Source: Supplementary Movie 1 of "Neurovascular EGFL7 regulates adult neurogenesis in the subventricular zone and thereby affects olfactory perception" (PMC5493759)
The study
The authors ask what EGFL7, a secreted protein, does to neural stem cells of the subventricular zone, a region of the adult mouse brain that makes new neurons. They compare normal mice with mice lacking EGFL7 or given extra EGFL7, both in the animal and in culture.

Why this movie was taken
It is the wild-type (normal EGFL7) reference for live imaging of primary cultures of neural stem and progenitor cells isolated from the adult mouse subventricular zone, grown without added growth factors. Single cells and their descendants were followed over time. The image is one grey transmitted-light panel (phase contrast/bright field, 20x objective); there is no fluorescent marker, so cells are judged by shape and behaviour only. The methods give one image every 5 min for 5-7 days at 37 °C and 8% CO2. The file has 211 frames, too few for that whole period at 5 min, so the real interval between movie frames and the time span covered are unsure. No clock or scale bar is visible in the first and last frames.

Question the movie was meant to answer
How do wild-type cells and their descendants behave over time in culture, in division, shape and movement?

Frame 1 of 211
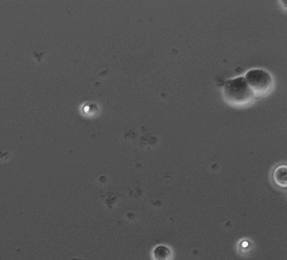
Neural stem and progenitor cells from the adult mouse subventricular zone have been separated from their niche and are at low density, so each cell's descendants can be followed. In the brain, slow-dividing, astrocyte-like stem cells produce fast-dividing transit-amplifying progenitors, which produce migrating neuroblasts. Earlier culture work showed that adherent subventricular zone cells can run this sequence without added growth factors, driven by cell-intrinsic programmes and signals from neighbours. One such signal is Notch, which helps hold stem cells in reserve and which secreted EGFL7 is known to modulate in other studies. These wild-type cells make normal EGFL7, so their divisions, shapes and movements set the baseline for cells lacking it.

The culture now looks unspread. The few sizeable cells are round and bright-edged in phase contrast, as expected of thick, loosely attached cells, and none carries a clear long process. Two large cells press together along a shared boundary; they may be sisters from a recent division or cells that stuck together, and one frame cannot decide. The smaller bodies with a very bright, condensed spot are probably dying cells, and the faint granules remnants of dissociation. Without a marker, no cell can yet be assigned to a lineage stage.

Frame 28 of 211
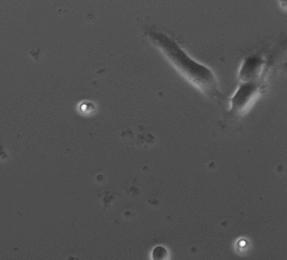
The cells have gone from loosely attached spheres to polarised, crawling cells, which requires adhesion to the substrate and rebuilding of the actin and microtubule cytoskeleton. The larger cell of the pair flattens first, loses its bright rim and fans out a thin sheet. It then pushes a process away from its neighbours, draws in the sheet and becomes a thick spindle with a tapered rear, probably by protruding at the front while myosin contracts the back. Its smaller partner stays compact for longer, so the two differ in timing, though that does not show different fates.

A third cell now lies beside the partner, and it was probably born here. A process first reaches from the partner toward the edge of the field. The partner then becomes a smooth, bright-rimmed sphere for one frame, as in mitosis, and in the next frame two compact bodies lie in line along the path of that process. The larger cell also rounds in that frame, so which one divided is not certain, and a cell sliding in along the process is not excluded. The new cell stretches past the partner and shortens again. The spindle shape alone does not make the first cell a neuroblast, since stem cells and progenitors also elongate. The bright-spotted bodies remain inert, supporting the view that they are dying or dead.

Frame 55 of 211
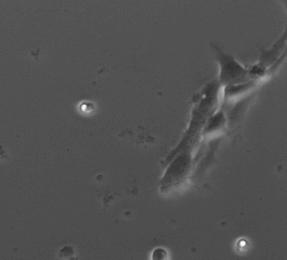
The cells now migrate as a contact-linked group instead of dispersing. The spindle cell reverses its polarity: it sends a new process toward its neighbours, drags its body along and draws in the end that had pointed away. It then turns and slides alongside them, and the cells line up in a loose, overlapping chain. One body pushes out ahead of the group, then falls partly back, so the movement is exploratory rather than steadily directed. Adhesion molecules probably hold them together while actin protrusions and myosin pulling keep rearranging the contacts. Such contact also permits Notch signalling, though nothing here reports it.

The group has grown from three cells to about five, probably in part by division. Near the end, a compact cell in mid-chain becomes smooth and bright-rimmed, and one frame later two bodies lie end to end where it was, as expected of daughters. Earlier, a flat cell separates from the spindle's upper end without any rounding, which overlap would explain equally well, and cells reaching in from the field edge may add others. Chain-like order resembles migrating neuroblasts, yet these broad, shape-shifting bodies do not establish that identity.

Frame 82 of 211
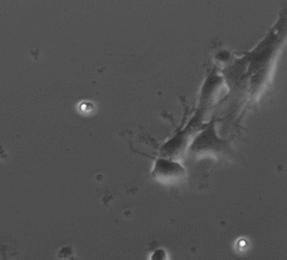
A cell at the lower end of the chain divides, the clearest division so far. It is spread and bright-edged in one frame; in the next, two equal, strongly haloed spheres touch in its place, as new daughters look while mitotic cortical tension still keeps them round. One frame later both have spread again, so the whole sequence is over within about two frames. One daughter becomes a broad, concave-edged fan that almost breaks away, while the other stays in the chain as a triangular cell. Within a few frames the fan pulls in, becomes compact and sits against its neighbours, so protrusion and cell-cell adhesion probably compete, with adhesion winning this time.

Fine, branching threads now fringe several cells. Those left along vacated paths are probably retraction fibres, while others may be exploratory filopodia; neither amounts to neuronal processes.

I count about six cells, and this division accounts for one of them. The small, dark, granular body at the chain's upper end stays compact and shifts with its neighbours. It is more likely carried debris or a dying cell than a mitotic one, which should round up bright-edged.

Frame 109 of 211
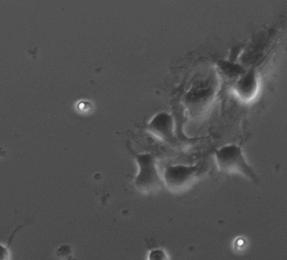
The chain is opening into a looser network and the group has grown to about eight cells, mainly, it seems, by division. The broad cell at the lower end and its triangular neighbour, the two daughters of the earlier division, each give way to two smaller bodies in the same one-frame step, about 22 frames after they were born. Sisters that start the cell cycle together are expected to divide at about the same time. Their rounding falls between frames, so a cell sliding out from beneath is not fully excluded. Entry also occurs: a rounded cell with a thin process has appeared at a distant edge of the field.

The compact cells first crowd together, then move apart around a central gap, leaving fine threads where they had touched. Adhesion is probably yielding to protrusion and traction, though none leaves for open substrate.

Cell shapes now diverge. One cell flattens into a wide, thin sheet around a granular centre, while its neighbours stay thick, small and short-processed. In other subventricular cultures, flat cells are often astroglia-like and compact ones progenitors, but shape alone cannot assign fate here.

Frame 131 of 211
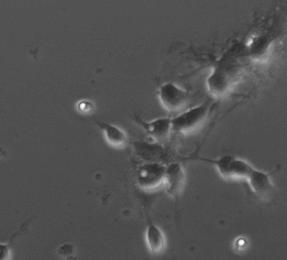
The culture is amplifying: the group goes from about eight cells to roughly a dozen as several cells divide within a few frames, while the cells become smaller and more process-bearing, as expected of transit-amplifying progenitors. An upper cell draws in its process and becomes a smooth, bright-rimmed sphere, and one frame later two slender bodies take its place. Just before, the broad flat cell loses its sheet, thickens and is replaced by two bodies inside its outline. Its astroglia-like shape was therefore a passing state; stem cells in such cultures are known to grow before dividing (PMC4779908). At the side, the triangular cell and a slender newcomer become a bright-rimmed dumbbell, then three bodies, so one of them probably divided. Two small bright spheres also appear briefly in the lower group, from division or perhaps blebbing. Cleavage itself is never caught.

Contact also brings in a cell. A member of the group reaches a long process down to the round cell that has sat at the lower field edge since the start. That link is lost, and the edge cell then sends its own process, elongates and moves toward the group. Meanwhile a small tapered cell leaves on the other side, process first, as neuroblasts move, without proving that fate.

A thin, granular sheet now underlies the upper chain, and processes bridge the widening gaps.

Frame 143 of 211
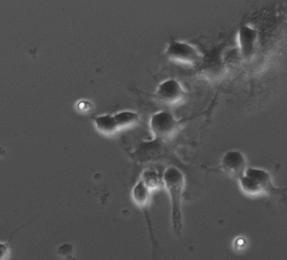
The cells are now mainly relocating: the count stays near a dozen and I see no cleavage. The paired cells facing the open substrate are not new sisters. The small tapered cell that had started to leave stalls, and a neighbour from the middle of the group stretches a process to it and slides alongside. Another cell moves into the vacated place, trailing a long branched process toward the upper chain.

The cell arriving from below completes its approach. Its body follows the leading process into contact and leaves a thin tail behind, as expected when the microtubule cytoskeleton and rear myosin contraction carry the nucleus forward. Its neighbour repeatedly extends and withdraws a thick process while its body barely moves, so protrusion alone does not produce migration.

Between them, one cell shrinks and turns granular, perhaps an early sign of death; another looked granular briefly, then recovered. Upper-chain cells keep slipping past one another, and one now emerges at the chain's edge. A thin, spread cell persists at the centre, possibly serving as a substrate.

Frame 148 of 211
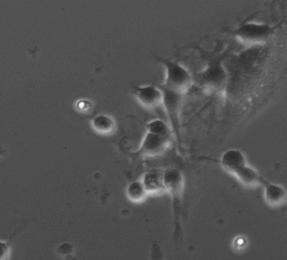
The group loosens and reforms, exposing more of a very large, flat cell beneath its upper end. A granular, fibrous sheet has lain there since about frame 112 while compact cells moved over it, so this shape lasts longer than that of the earlier thin cell. It resembles the astroglia-like cells that support progenitors in other subventricular cultures, though its identity is unproven.

The outer pair separates: one cell stays behind, compact, while the other returns to the middle and settles against the cell with the branched process, so that contact was only adhesive.

About fifteen cells are now present. A thick chain cell gives way to two smaller bodies, one of them briefly a small, bright-edged sphere, beside an elongating neighbour. Division is likely, though overlap is not excluded; a slender cell there then sends a long process down toward the group. The notched body at the side resolves into two cells joined by a thin bridge, but three separate cells had already been visible there, so an overlapping pair has simply slid apart.

Below, one cell loses its tail and rounds up, from lost adhesion or possibly before mitosis. Its granular neighbour persists without shrinking further, which weakens my suggestion of death.

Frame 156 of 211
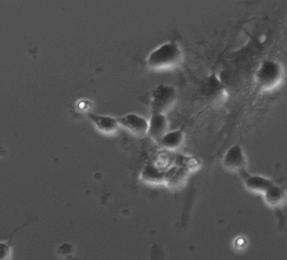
Cells in the lower cluster bleb strongly, possibly from apoptosis, while their neighbours keep migrating. The granular cell becomes coarser, the once-tailed cell beside it also turns granular, and bright, vesicle-like bodies swell from the cluster, as when caspases drive cortical contraction and the membrane blebs. Death of the granular cell is therefore plausible again, although blebbing alone can be reversible. At least one smoother cell slid down into this cluster, so its losses cannot be counted, and no cause is visible.

Elsewhere, one upper cell leaves process first, then turns back and stops short of the group. The outermost compact cell returns to the group, moves out again and a second cell slides in behind it, forming a short chain. Another cell crosses the large flat cell, which stays spread, consistent with an astroglia-like substrate.

Beside the group, the middle cell of the trio shifts from one neighbour to the other while a thin bridge remains. Such partner exchange favours adhesion over unfinished cytokinesis; I see no clear division.

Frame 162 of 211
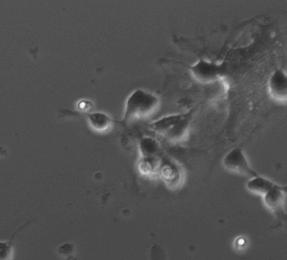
The group contracts and then reopens, showing how quickly these cells trade neighbour contact for movement. The second cell of the short chain is drawn back into the group, leaving the outermost cell isolated. The remaining cells pack into a tight column, then fan out as one cell emerges at the top and another broadens into a triangle. Shared adhesions and myosin tension could produce the packing, with renewed protrusion breaking it. The outer cell meanwhile sends a process away from the group.

The solitary upper cell, after wandering, elongates toward the large flat cell and pulls its body onto the sheet's edge, leaving fine threads behind. The flat cell stays spread, strengthening its reading as an astroglia-like substrate.

The dying cluster shrinks to rounded bodies with ring-like vesicles that stay attached to live neighbours. Neighbours may be dragging or engulfing them, but vacuolated living cells remain possible. Crowding makes losses uncountable, and I see no cleavage. The side trio stays linked, still without separating.

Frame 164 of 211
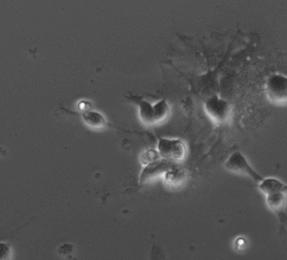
The group splits into two contact-linked parts as its cells keep exchanging neighbours, so adhesion is strong enough to hold cells together but not to fix their places. They first pack into a single column. Two dark lobes, probably two cells, then break away at its upper end and press together in a notched, heart-like pair. They may be earlier neighbours brought together or new sisters, since no cleavage is visible. Below, a squarish cell and a newly arched one lie against the ring-like bodies. Those bodies stay attached while their neighbours change shape, which fits dragging or engulfment but proves neither.

The outer cell barely moves, and its link to the group is drawn out into a long thread, so contact persists across the widening gap. A compact cell crosses the large flat cell's sheet toward the group, while that sheet changes its outline and shows branching, fibrous extensions. It therefore remains a plausible astroglia-like substrate, though a dynamic one. The side trio's bridge lengthens without breaking.

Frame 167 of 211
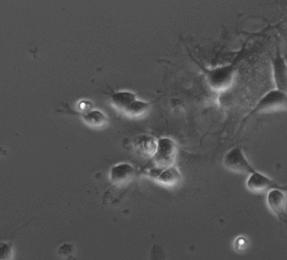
The group keeps dispersing by small, reversible moves. The arched cell swings its body out into open substrate, trailing a thick process back to the cluster; the process thins and beads as the cell rounds up, so adhesion at the rear is probably yielding slowly. The heart-like pair unfolds into two cells and glides together to the outer cell, touches it, then draws back slightly. The outer cell's long thread is no longer visible, so that contact did not last.

The ring-like body swells into a pale, vesicle-filled sphere against a live neighbour, which favours late death with membrane failure over a living vacuolated cell; engulfment is not evident.

On the large flat cell, the compact cell apparently reverses and moves back over the sheet's dark centre, where a second, process-bearing cell is no longer distinct; a bright streak, probably belonging to the flat cell, stays behind. At the field edge, a smooth round cell gives way in one frame to two tapered ones, one extending a long process along the sheet; division or entry could explain this. In the side trio, the middle cell pulls away from one neighbour toward the other, again exchanging partners.

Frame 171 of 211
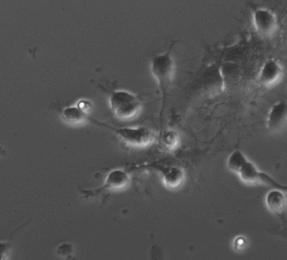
A compact cell on the large flat cell almost certainly divides. It withdraws its processes and becomes a smooth, bright-rimmed sphere, as when mitotic cortical tension rises, and in the next frame two similar bodies lie side by side across a cleft. Cleavage itself falls between frames, which suggests an interval well above 5 min. One presumed daughter quickly polarises, leaves the sheet and extends a long process toward the group. The other is probably the compact cell that appears on the far side of the sheet, though it may have entered from the field edge.

The dying sphere is left by its neighbour and shrinks, against engulfment by that cell. That neighbour, still motile, extends a long process to the outer cell, restoring contact. The arched cell stretches a branched process into open substrate, while one member of the side trio rounds up as the other two press together.

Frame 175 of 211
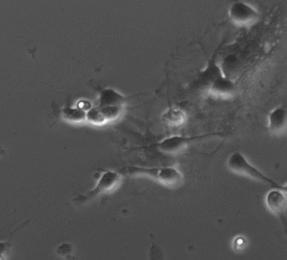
The group's outer cells reunite while other cells change direction or partners, so contact works here as a reversible traction system. The neighbour linked to the outer cell by a long process first presses under the paired cells. Then all three move over to the outer cell, which barely shifts, and form a tight four-cell cluster that keeps rearranging. Anchored processes, myosin pulling and cell-cell adhesion could together draw the bodies in.

The presumed daughter slides down along its long process, which was therefore a leading process. The cell passes the dying sphere, becomes compact, then turns back and stretches into a two-ended spindle with a process toward the large flat cell. The sphere shifts and turns paler without being engulfed, probably dragged by attached threads.

On the sheet, a compact cell, probably the other presumed daughter, crosses quickly and settles at its near edge. Below, the granular cell extends a thick process to the arched cell, evidence that it is alive. The side trio's middle cell switches to the rounded partner. I see no division.

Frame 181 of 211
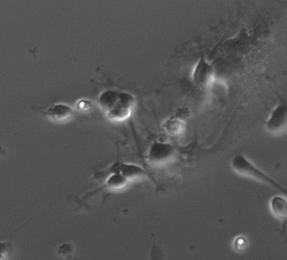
The four-cell cluster quickly comes apart, so its adhesion is again reversible. The outer cell slips away, while the other three press so tightly that they briefly look like one mass before three lobes reappear. That is overlap and compaction, not division. By the end a long, thin process runs from the trio down past the lower pair, probably a new exploratory extension.

In the lower pair, the granular cell's link to the arched cell first bows. Its body then moves into the process and lands against its partner, mostly in the last frames. This fits a leading process anchoring before myosin and microtubules bring the nucleus forward.

The presumed daughter reverses once more: it loses its process toward the large flat cell, slides back and becomes compact beside the dying sphere, which is still not engulfed. On the sheet, one cell near the edge flattens and fades, while another, probably its compact neighbour, moves up the sheet's margin and partly back. I see no mitotic rounding or cleavage.

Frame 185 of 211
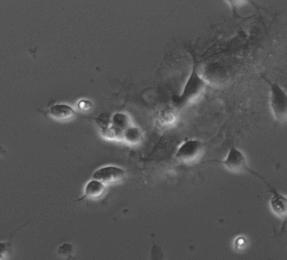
The trio moves toward the lower pair by repeatedly reshaping, in a pull-and-reset rhythm. Its long process is gone at once, supporting a brief exploratory extension. The cells then spread into a triangle with a broad tip pointing the same way, draw in, and end displaced in that direction. A thin thread again reaches the outer cell. One member or fragment on the trio's outer side now looks granular, perhaps from blebbing; both death and recovery have followed that look here.

The presumed daughter leaves the dying sphere, climbs a curved process toward the large flat cell, then drops partway back and compacts. It uncovers a thin, branched sheet, probably a flat cell's extension. A side-trio cell keeps its process to the rounded partner and sends a second toward this daughter.

A cell on the large sheet stretches a thick process to the dying sphere, which pales but is not visibly engulfed. The lower pair withdraws most of its processes and smooths, probably from reduced adhesion. Another cell comes into view beyond the sheet, most likely by entry; I see no cleavage.

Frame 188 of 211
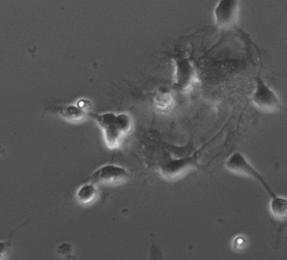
A cell on the large flat sheet makes a fast surge along its own process, again showing leading-process migration. It first sends a long process past the dying sphere toward the trio, then its body moves down into it, trailing a tail, as expected of an anchored front with myosin pulling the body forward. One frame later that position is empty and a compact cell sits back at the sheet's edge. It probably reversed, but a second sheet cell nearby makes identity uncertain.

The trio's granular member briefly shows ring-like vesicles, then three smooth lobes return, which favours transient blebbing over death. The trio's link to the outer cell thickens while the upper cell of the lower pair reaches toward it and withdraws.

The presumed daughter elongates, extending a process up along the sheet, and the side trio's middle cell drops its link on that side while keeping the stout one to its partner. At the top, a cell enters, confirming immigration. The dying sphere rounds up but persists, and I see no cleavage.

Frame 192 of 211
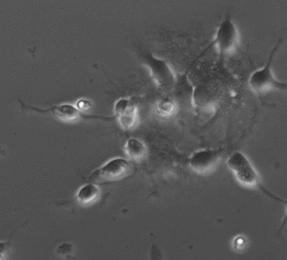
One cell leaves the trio for the lower pair, and a process appears to lay the route first. A thin thread joins the two groups while the trio still has three lobes. It bows, and one frame later a compact cell sits against the lower pair with two bodies left behind. The count is conserved, so this is partner exchange rather than division, probably fast translocation along an anchored process. One remaining body is pale and vesicle-filled after repeated granular episodes, so I was too quick to favour harmless blebbing; early death is again plausible.

The outer cell becomes two-ended, growing a long process into open substrate while keeping a thin link to the trio. The newcomer moves onto the large flat sheet, as a sheet cell elongates and starts to leave past the dying sphere, which persists. The presumed daughter loses its process along the sheet, compacts and slides toward the side trio's middle cell. In that trio the granular partner travels instead: its body slides up the stout link within two frames and settles against the middle cell, while a process still runs back to the field edge.

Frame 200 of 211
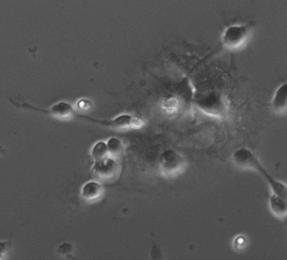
Another cell appears to pass from the former trio to the lower group, again behind a scouting process. First a curved process arcs down from the upper cells and around the lower group; soon the upper cells drop from three lobes to two bodies as the lower group rises from three to four. The paired round cells there therefore need not be sisters. The two bodies I counted left behind probably hid a third by overlap. The pale, vesicle-filled body shrinks against its surviving neighbour, strengthening the case for its death.

The sheet cell I thought was leaving rounds up outside, sends a process back to the sheet, flattens and crosses past the dying sphere, which persists. The large flat cell thus seems a favoured, though not obligatory, substrate. The presumed daughter leaves the side trio's middle cell and slides toward the lower group. The granular partner stays against the middle cell for a few frames while a third, round cell shows at the field edge, then withdraws to that edge. Two bodies there are thus the trio's known members, and no division is needed. I see no cleavage.

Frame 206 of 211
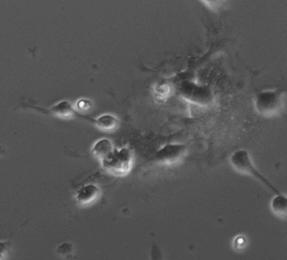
The pale, vesicle-filled body changes hands, moving from its surviving neighbour to the lower group. It first slips off the neighbour's end. The neighbour then bends down until all three touch, and one frame later the body lies against the lower cells. The neighbour recoils, rounds up and keeps its link to the outer cell. A dying body could be carried this way by adhesion, but a motile, blebbing cell could also do it, so my reading of death is less secure. A lower cell then curves around it, and it merges into a dark, ragged mass, consistent with engulfment or simple overlap.

The uppermost cell again moves process first: it reaches past the field edge, stretches, and its body follows almost out of view, leaving its link to the sheet behind. A sheet cell extends two processes, slides to the dying sphere and returns; the sphere shifts but persists. The presumed daughter elongates over a thin sheet. The body beside the side trio's partner is no longer distinct, having left or been overlapped. I see no cleavage.

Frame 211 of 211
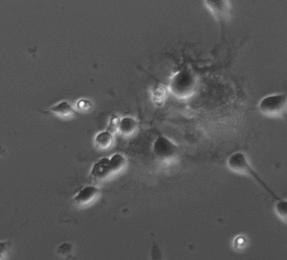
The pale, vesicle-filled body probably separates from the cells that seemed to take it in, so overlap now explains the dark mass better than engulfment. A pale body reappears between the lower cells, then a similar one sits above them, against its former neighbour, and ends as a small bright remnant. Overlap prevents certain tracking, but the shrinkage again favours death.

That neighbour moves away from the outer cell, stretching their link until it is no longer visible. The outer cell also withdraws its long process, as if adhesion failed at both ends. The lower group's upper round cell joins the neighbour, leaving a two-lobed pair below.

The uppermost cell returns to the field, the presumed daughter thickens and compacts, and a sheet cell rounds beside the persistent dying sphere. Rounding alone does not show mitosis; I see no cleavage. The movie ends with wild-type cells still motile and exchanging contacts, several divisions behind them, and a large flat cell that was not seen to divide; lineages are only partly traceable.

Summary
Adult subventricular zone stem and progenitor cells carry out adhesion, division, migration and some death without added growth factors. Times are frame numbers; if the 211 frames span the stated 5-7 days, one frame is about 34-48 min. At frame 1 the cells are round and unspread. By frame 28 they have attached and polarised, and a first probable division (frames 13-14) gives three cells. By frames 55-82 they form a loose chain of about five or six cells that detach and rejoin. Clear divisions occur at frames 73-74, 117-118 and 168-169, each seen as bright rounding and paired bodies; probable ones fall at frames 53-54, 95-96 and 116-123. Together with immigration they raise the group to about a dozen smaller, process-bearing cells by frame 131 and about fifteen by frame 148. From about frame 112 a large, granular flat cell lies beneath others, resembling an astroglia-like substrate. Strong blebbing from frame 149 suggests some death. After frame 156 the cells mostly trade neighbours: processes reach out first and bodies often follow, probably drawn by adhesion and myosin pulling. At frame 211 several clusters and isolated cells remain, some linked by long processes.

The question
The movie answers this partly. Wild-type cells go through repeated divisions, become smaller and more process-bearing (compare frames 1 and 131), and migrate in a reversible, contact-seeking way. This fits the known order of amplifying divisions before neuroblasts (PMC4779908). The authors describe one branch that amplifies toward neurons and another that stays flat and quiescent; the large flat cell was not seen to divide from about frame 112 to 211, which agrees, but its origin cannot be traced to the founder pair because cells cross the field edge. Shape is not a stable identity: another flat cell thickened and probably divided at frames 116-117. Cleavage falls between frames and cells overlap, so full lineages and final fates cannot be read, and neuroblast or astroglial identity is unproven without markers. The effect of EGFL7 cannot be judged, since this is only the wild-type reference.

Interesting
First, divisions come in near-synchronous rounds. The two daughters born at frame 74 are both replaced by two bodies at frames 95-96, about 22 frames later, and another burst follows at frames 116-123. At the estimated interval that is roughly 12-18 h per cycle, fitting fast progenitors. I am confident of the divisions at frames 74, 117 and 168, moderately of the synchrony, less of the hours. A FUCCI cell-cycle reporter with a clock on each frame would test it.

Second, processes often precede body movement, and long threads join groups before cells exchange (frames 171-200); one cell slid along a stout link within two frames (190-192). Anchored processes may act as routes. I am fairly sure of the order, less of the cause. Imaging membrane and centrosome labels at short intervals, with myosin II inhibition or laser cutting of a process, would test this.

Third, granular, vesicle-filled cells sometimes recover, while the presumed dying sphere persists from about frame 164 to 211 without clear engulfment. Blebbing may be reversible, and clearance slow without microglia. I am moderately sure of persistence, unsure of death. Live caspase and annexin V reporters, with microglia added, would test both.

